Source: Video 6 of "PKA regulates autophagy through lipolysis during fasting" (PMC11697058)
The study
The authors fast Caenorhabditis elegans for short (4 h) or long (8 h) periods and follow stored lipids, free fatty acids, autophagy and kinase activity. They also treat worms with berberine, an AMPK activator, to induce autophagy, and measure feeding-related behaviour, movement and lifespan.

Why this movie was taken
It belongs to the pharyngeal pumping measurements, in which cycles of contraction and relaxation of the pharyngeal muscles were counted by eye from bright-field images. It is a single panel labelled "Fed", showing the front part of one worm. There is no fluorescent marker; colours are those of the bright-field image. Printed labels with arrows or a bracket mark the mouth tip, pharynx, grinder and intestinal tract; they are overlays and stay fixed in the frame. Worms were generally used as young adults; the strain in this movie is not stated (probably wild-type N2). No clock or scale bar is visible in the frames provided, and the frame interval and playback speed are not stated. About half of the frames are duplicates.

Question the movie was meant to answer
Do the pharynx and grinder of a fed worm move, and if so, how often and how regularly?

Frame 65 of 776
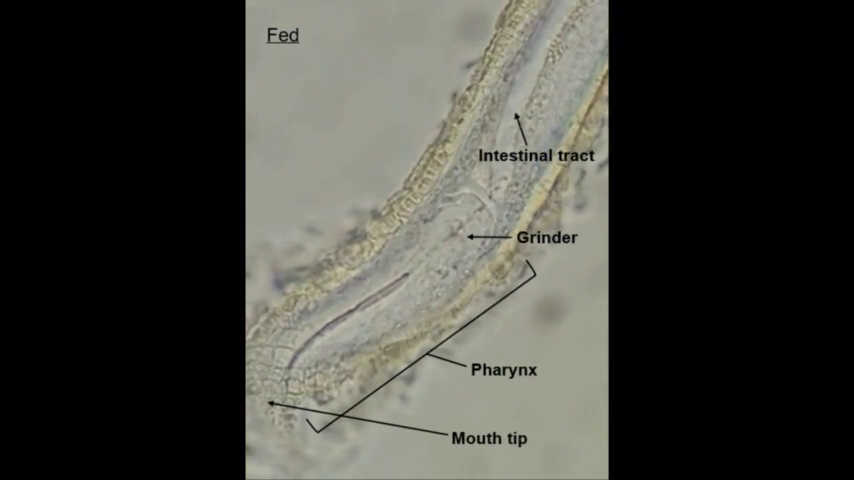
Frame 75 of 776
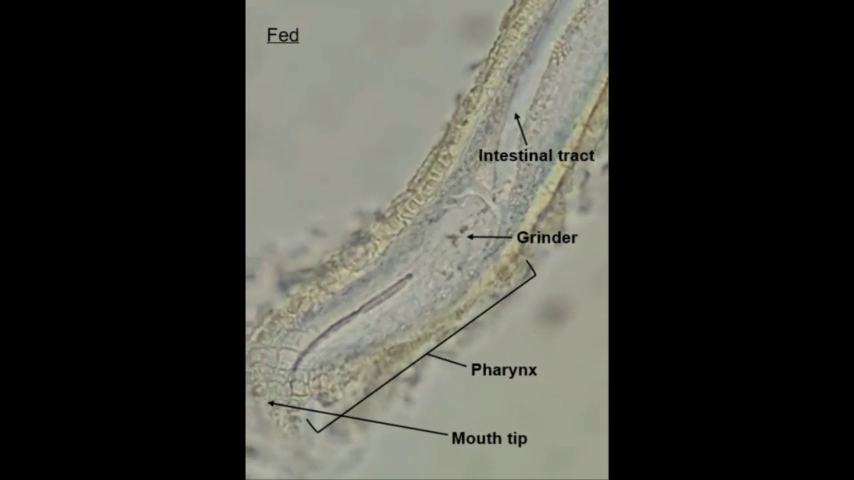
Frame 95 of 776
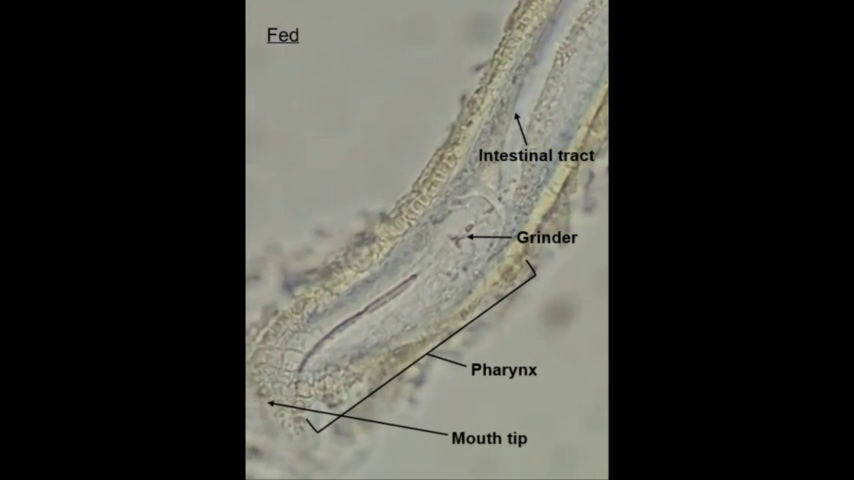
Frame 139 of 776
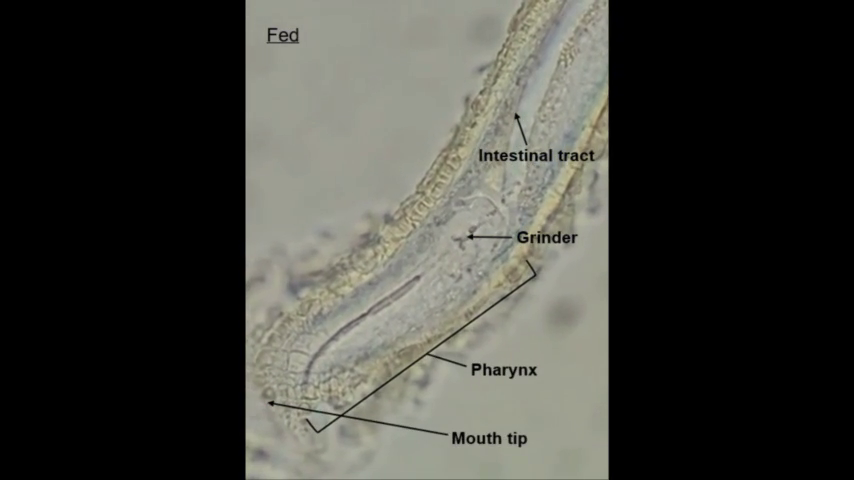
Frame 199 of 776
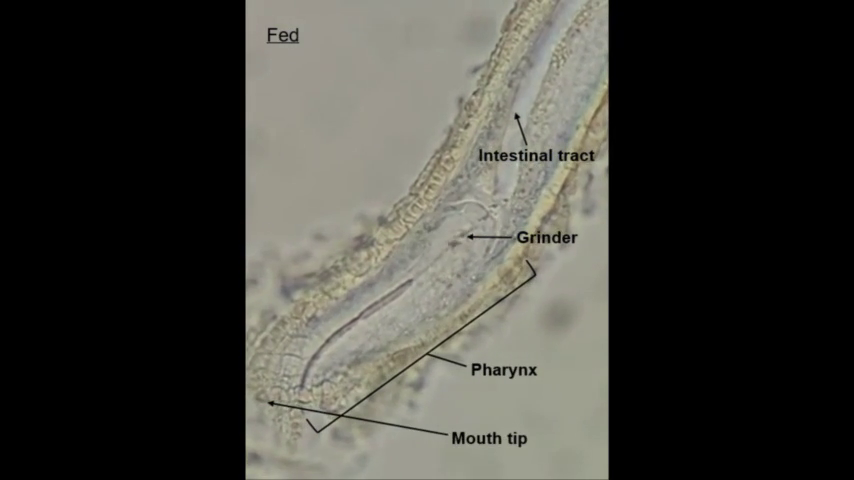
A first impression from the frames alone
Grinder contracts nine times without a clear opening of the front lumen. Seen in frames: at 593 and 737 the grinder plates are spread into an open, many-pointed outline, yet the corpus lumen is as narrow as in the neighbouring rest frames (571, 725). Close tracking in the notes gave the same result for all nine pumps, with only a 2-5 degree tilt of the rear lumen in most later ones. Established: corpus and terminal bulb normally contract almost together, and corpus opening is what draws in food. Inference: the terminal bulb may be firing alone or with a very weak corpus contraction, so counting grinder cycles would overstate ingestion. A corpus opening toward or away from the viewer could be hidden.

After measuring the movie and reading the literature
Worm's grinder pumps while front throat looks shut
In one slow-pumping fed worm the food grinder at the back of the throat opened nine times, but the front part that normally sucks in food widened by no more than half a pixel on any of them, a pattern described before in worms whose nervous system was silenced or that lacked one throat neuron.

Feeding C. elegans normally contract the front of the pharynx (corpus) and the rear bulb almost together, and corpus contraction draws food in. The first reader saw the grinder open nine times with no clear opening of the front lumen. What could not be tested comes first: there is no muscle recording, second viewing angle, bead uptake, or same-optics example of a normal corpus opening, and this is one worm.

Within those limits the observation holds. A stabilised montage shows nine grinder openings of 3-6 sampled frames. I straightened the front lumen in all frames and aligned it to onset. Mean widening exceeded half a pixel in 0 of 9 pumps in any segment. Rear spacing changed by -0.07 +/- 0.07 of 5.42 px and front width by -0.11 +/- 0.04 of 6.74 px; inserted widenings of 0.5 and 1 px were recovered.

Some measurements go the other way. Near the lumen's rear tip 3 of 9 pumps widened by 0.37-0.46 px, above the rest-frame 95th percentile, as did 4 of 9 slightly in another rear segment, although others narrowed and several shifts persisted after closure. The rear lumen also loses contrast at onset, and tilts 3-6 degrees in pumps 3-5. I read most of this as the bulb tugging the corpus, but a weak local contraction is not excluded. A cruder width measure gave large jumps that also occur at rest.

The best explanation is bulb-only or bulb-dominant contraction. It is a known motion. Worms lacking the M1 neuron show uncoupled pumps in which the grinder moves and the procorpus does not. Silencing the nervous system while stimulating pharyngeal muscle gave bulb-only, prolonged contractions in 31 of 37 worms, while 15 of 15 unmanipulated worms had normal corpus contractions. Here the openings are long compared with the fasted movie, if playback is comparable. Weak nervous drive, compression and damage are all possible causes; none was tested.

The paper plots only rates, about 6 per 30 s fed and 24 after short fasting (Fig. 6E; repeated in mmc3.pdf), and does not separate corpus from bulb in the passages read. The fasted movie cannot show whether its corpus opens. That grinder counts overstate ingestion is a fair inference without a measurement behind it.

Verdict: a real observation, not reported in its source, and a new instance of a known kind. Bead uptake per grinder cycle, with calcium imaging of corpus and bulb in several slide-mounted worms, would decide it.

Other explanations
1. Very weak or local corpus contraction below about 0.5 px (about 0.25; counted within bulb-dominant). For: 3 of 9 pumps widen 0.37-0.46 px at the rear tip; feeble corpus contractions in 6 of 37 nerve-silenced worms. Not excluded.
2. Normal corpus opening hidden by viewing angle or focus (about 0.15). For: one roll angle; rear contrast and darkness fall at onset. Against: the three-armed lumen (established anatomy) opens to a triangle, so a side view should change (inference); front profile nearly unchanged.
3. Corpus contraction too brief for the frames (about 0.05). Against: normally about 200 ms; only 4 of 387 kept pairs are near-identical, skipped frames are stated to be mostly duplicates, and true timing is unknown.
4. Cause: compression or damage rather than weak nervous drive (about 0.3 as a cause). For: rough, debris-coated surface and little movement; mounting not described in the passages read. Untested.
5. Passive movement or swallowing wave rather than pumps (under 0.05). Against: large repeated plate opening, residual 11.2 v 1.9.

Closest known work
PMC8331187 (opened): worms lacking the M1 neuron show "uncoupled" pumps, grinder contracting and procorpus not. Same motion; differs by ablation and light stimulus; typical pumps contract both together.
PMC4791602 (opened): nervous system silenced and pharyngeal muscle light-stimulated, 31/37 bulb without corpus, 6/37 feeble corpus, bulb contraction 805 ms; 15 unmanipulated worms all had normal corpus contractions. Same: bulb-only and long; differs: here spontaneous, no stated manipulation.
PMC4267947 (opened): eat-5 mutants lose synchrony, mostly corpus without bulb, the reverse; wild type tightly synchronised.
PMC6499512 (opened): eat-2 slow pumping, prolonged contractions; no bulb-only pumps in passages read.
PMC5356515 (opened): no relevant passage found.
Left as new: only that such pumps occur nine in a row in one fed worm with no stated manipulation.

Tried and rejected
A threshold width gave jumps of 4-5.6 px in rear segments in pumps 3 and 6-9. Rejected as opening: the rest-frame null reaches 4.8 px, and in the straightened pictures the two lumen edges do not separate; I infer the threshold caught grey tissue beside the lumen. Tip-to-grinder distance had no consistent direction. Fasted movie as a positive control failed: residual ahead of the bulb rises (95th percentile 2.9-4.1 v 1.6-2.6) but its lumen cannot be traced. The late rise in the aligned grinder trace is probably the printed arrow and drift (inferred). Searches found no report of bulb-only pumps in untreated worms; the search covers titles and abstracts only.

